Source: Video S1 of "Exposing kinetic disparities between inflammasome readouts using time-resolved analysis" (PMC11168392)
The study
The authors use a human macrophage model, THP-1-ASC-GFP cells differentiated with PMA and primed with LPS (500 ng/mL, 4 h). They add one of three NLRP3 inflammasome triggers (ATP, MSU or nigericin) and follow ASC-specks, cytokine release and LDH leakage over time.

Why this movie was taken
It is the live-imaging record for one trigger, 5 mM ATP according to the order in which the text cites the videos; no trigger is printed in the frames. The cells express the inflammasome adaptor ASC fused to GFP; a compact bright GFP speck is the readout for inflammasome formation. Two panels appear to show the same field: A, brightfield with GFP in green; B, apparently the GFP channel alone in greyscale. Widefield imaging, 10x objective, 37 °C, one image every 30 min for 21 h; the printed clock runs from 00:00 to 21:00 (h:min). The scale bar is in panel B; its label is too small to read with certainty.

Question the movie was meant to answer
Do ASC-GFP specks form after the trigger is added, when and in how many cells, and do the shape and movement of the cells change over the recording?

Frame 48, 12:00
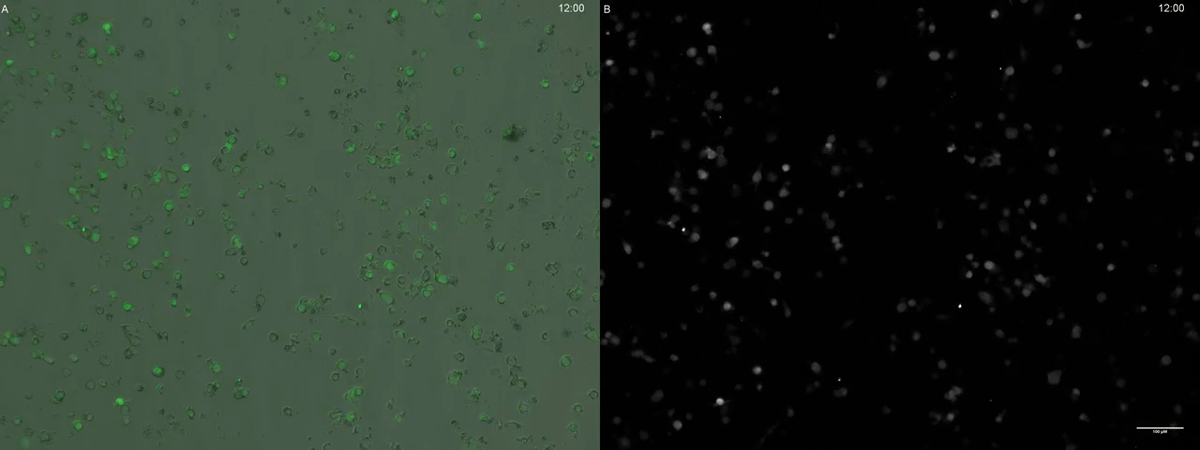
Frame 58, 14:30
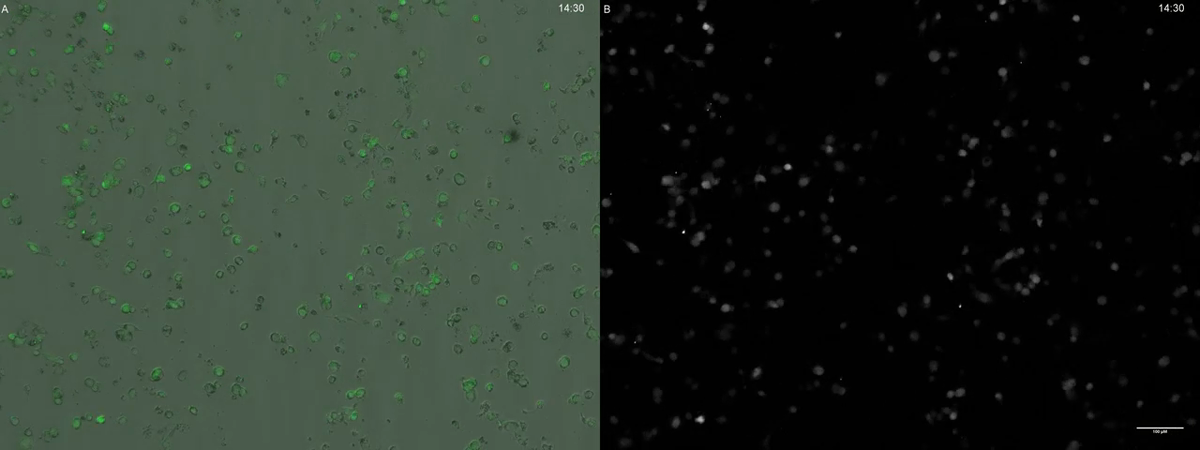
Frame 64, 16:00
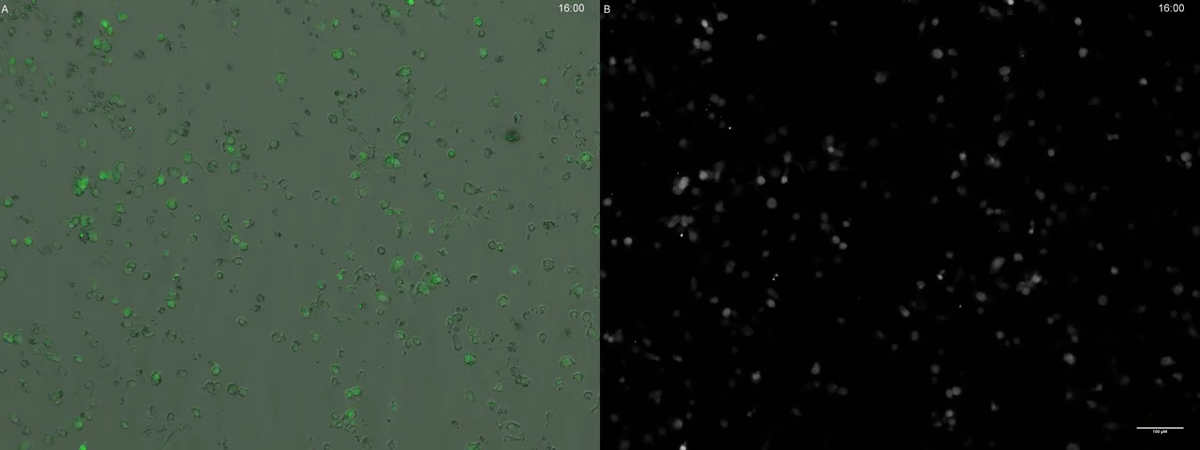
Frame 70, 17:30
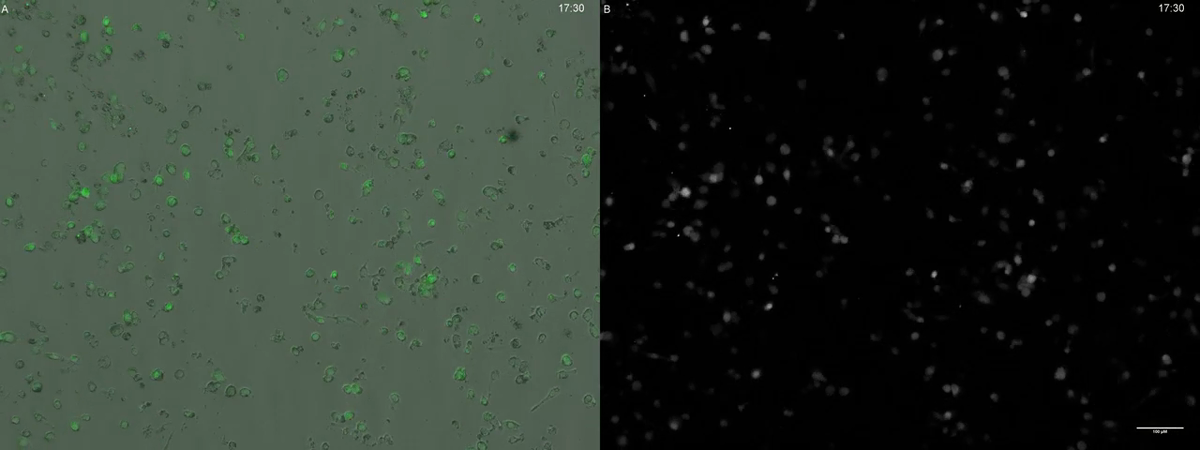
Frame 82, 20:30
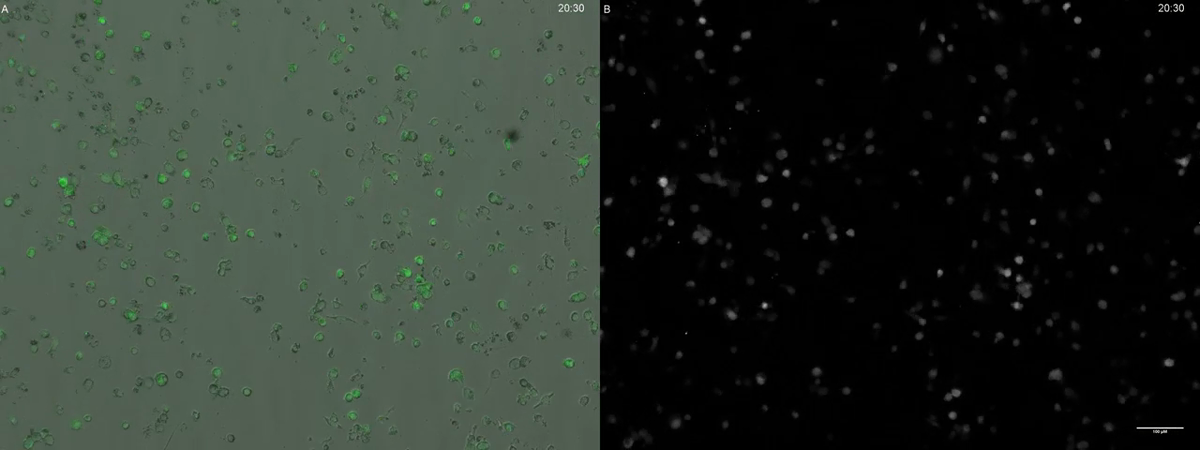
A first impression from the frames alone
Late inflammasome assembly appears confined to the dimmest ASC-GFP cells, although bright cells are by then common. Seen in frames: early and middle conversions include bright macrophages (03:30, 07:30, 10:30), but every tracked conversion after 12:00 is in a weak or very dim cell. Over the same hours most GFP-positive cells brighten and stay diffuse. Established: ASC polymerisation is nucleated and concentration-dependent, so more ASC should if anything favour conversion. Inference: dim cells may be already stressed or leaking, may respond poorly to NF-kB (low reporter but altered survival signalling), or may carry relatively more untagged ASC. Alternatively, bright cells that remain may be survivors with low P2X7 or NLRP3. Late specks could thus follow a different route from the early ATP response, such as secondary NLRP3 activation in dying cells. The numbers are small.

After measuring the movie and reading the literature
Late specks lean dim, but no rule
In this one field, presumed ATP-triggered, 11 of 12 cells scored as forming an inflammasome speck after 12 hours were outside the brightest third, but two were of above-median brightness, a bright cell converted at 12:00 itself, the shift depends on which events are counted, and the presumed MSU movie does not show it.

The tests that would settle this claim could not be run: a hazard model over every tracked cell, blind scoring, a second ATP field, an LPS-only movie and a death dye. What follows is a count from one field.

Specks do keep appearing after 12:00. In most cases a diffuse cell loses its haze within one 30-min interval and one or two points of light replace it, on a cell in brightfield. The follow-up paper in the same system also finds ATP specks forming beyond the early wave.

Ranked against every GFP-positive cell of the preceding frame, the 12 late precursors lean dim: median 26th percentile, one of 12 in the brightest third. But 'confined to the dimmest' is wrong. Two of 12 are above the median: the round cell that makes both lower-left specks at 16:00 (69th) and a 13:00 cell (61st). At 12:00, the first frame of the claim, one of two adjacent bright cells becomes one of the movie's brightest specks. The cut-off falls just after a bright case, although a permutation with a free cut-off gave p=0.006 on the curated set.

That set favoured the idea: it kept late specks with barely visible precursors but omitted early ones. Adding eight weakens the shift to p=0.027, or p=0.30 if they count as the dimmest. The deficit of brightest-third cells stays nominal: 1 of 12 late against 12-13 of 27 early, p about 0.03. Fully automatic matching shows no change (p=0.82), nor does speck brightness over time (p=0.82), although the very brightest specks are all early, 7 of 28 against 0 of 14. In the presumed MSU movie 9 of 20 late converters are in the brightest third.

The late cells are not one kind. Some are small, dark or rounded, which could fit stress, and LDH is raised at 21 h in Fig. 5A. Others are spread and may look dim in widefield because they are thin, and one is an ordinary round cell. A separate late route is neither shown nor needed; resistant bright survivors remain possible. Untreated wells carry a few specks (Fig. S1), so some late events may be background.

The source passages read, the six speck-related figures opened and the two papers opened do not relate late conversion to cell brightness. My verdict: a weak lean in one field, partly selection, not a rule.

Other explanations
(1) Bright late cells are non-responder survivors, so hazard falls on others (about 20%). For: bright diffuse cells persist; top-third deficit. Against: movie 2 keeps bright diffuse cells yet has bright late converters. Receptor and NLRP3 levels untested.
(2) Dim late cells are stressed or dying, with secondary activation (about 12%). For: small, dark or rounded bodies at 13:30, 17:30, 19:00 and a small body at 21:00, precursor diameters 5.2-5.5 px v about 7 px for many early ones; one 13:00 cell fades first; LDH is raised at 21 h in Fig. 5A. Against: the 16:00 and 19:30 dim cells are spread and the 16:00 double is round and ordinary; similar small dim precursors at 5:30-6:30. Viability untested.
(3) Thickness or focus: spread cells look dim in widefield. Fits 16:00 and 19:30; inference.
(4) Debris or fragments: possible for the multi-focus 13:00 and 20:30 clusters and the 21:00 body; unlikely for persistent single specks.
(5) More untagged ASC or weak NF-kB response in dim cells: untestable here (under 5%).

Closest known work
PMC13139490 (opened), the nearest: follow-up speck tracking, same cells and triggers. Same: ATP specks form mostly in the first 5 h and continue later; no link between speck lifetime and formation time. Differs: tracks specks, not cells; no precursor brightness in the passages read. PMC13012725 (opened, passages): ASC is supersaturated, and membrane permeabilisation rises with ASC level in engineered THP-1. Differs: optogenetic trigger, no late ATP phase; that dim cells can convert once nucleated is my inference. PMC4917984 (not opened, abstract opening only): ASC filaments as amplifier. Left as new: only the unproven deficit of bright cells among late converters.

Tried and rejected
Duplicate frames handled. Looser threshold to recover late conversions inside bright cells: 46 candidates, 28 viewed, mostly motile bright cells, small moving specks or events already listed, with no new bright conversion after 12:00; 18 not viewed, so a missed bright one is possible. Old moving specks were removed (12:30, 13:30 and 4:00 on the right). A 13:30 focus beside a bright cell (91st percentile by automatic matching) was dropped because it was already there at 12:00-13:00 and the cell stays intact; counting it would weaken the lean. Automatic matching was not relied on alone because many cells move more than 7 px in 30 min. Curation was by eye and not blind to time.

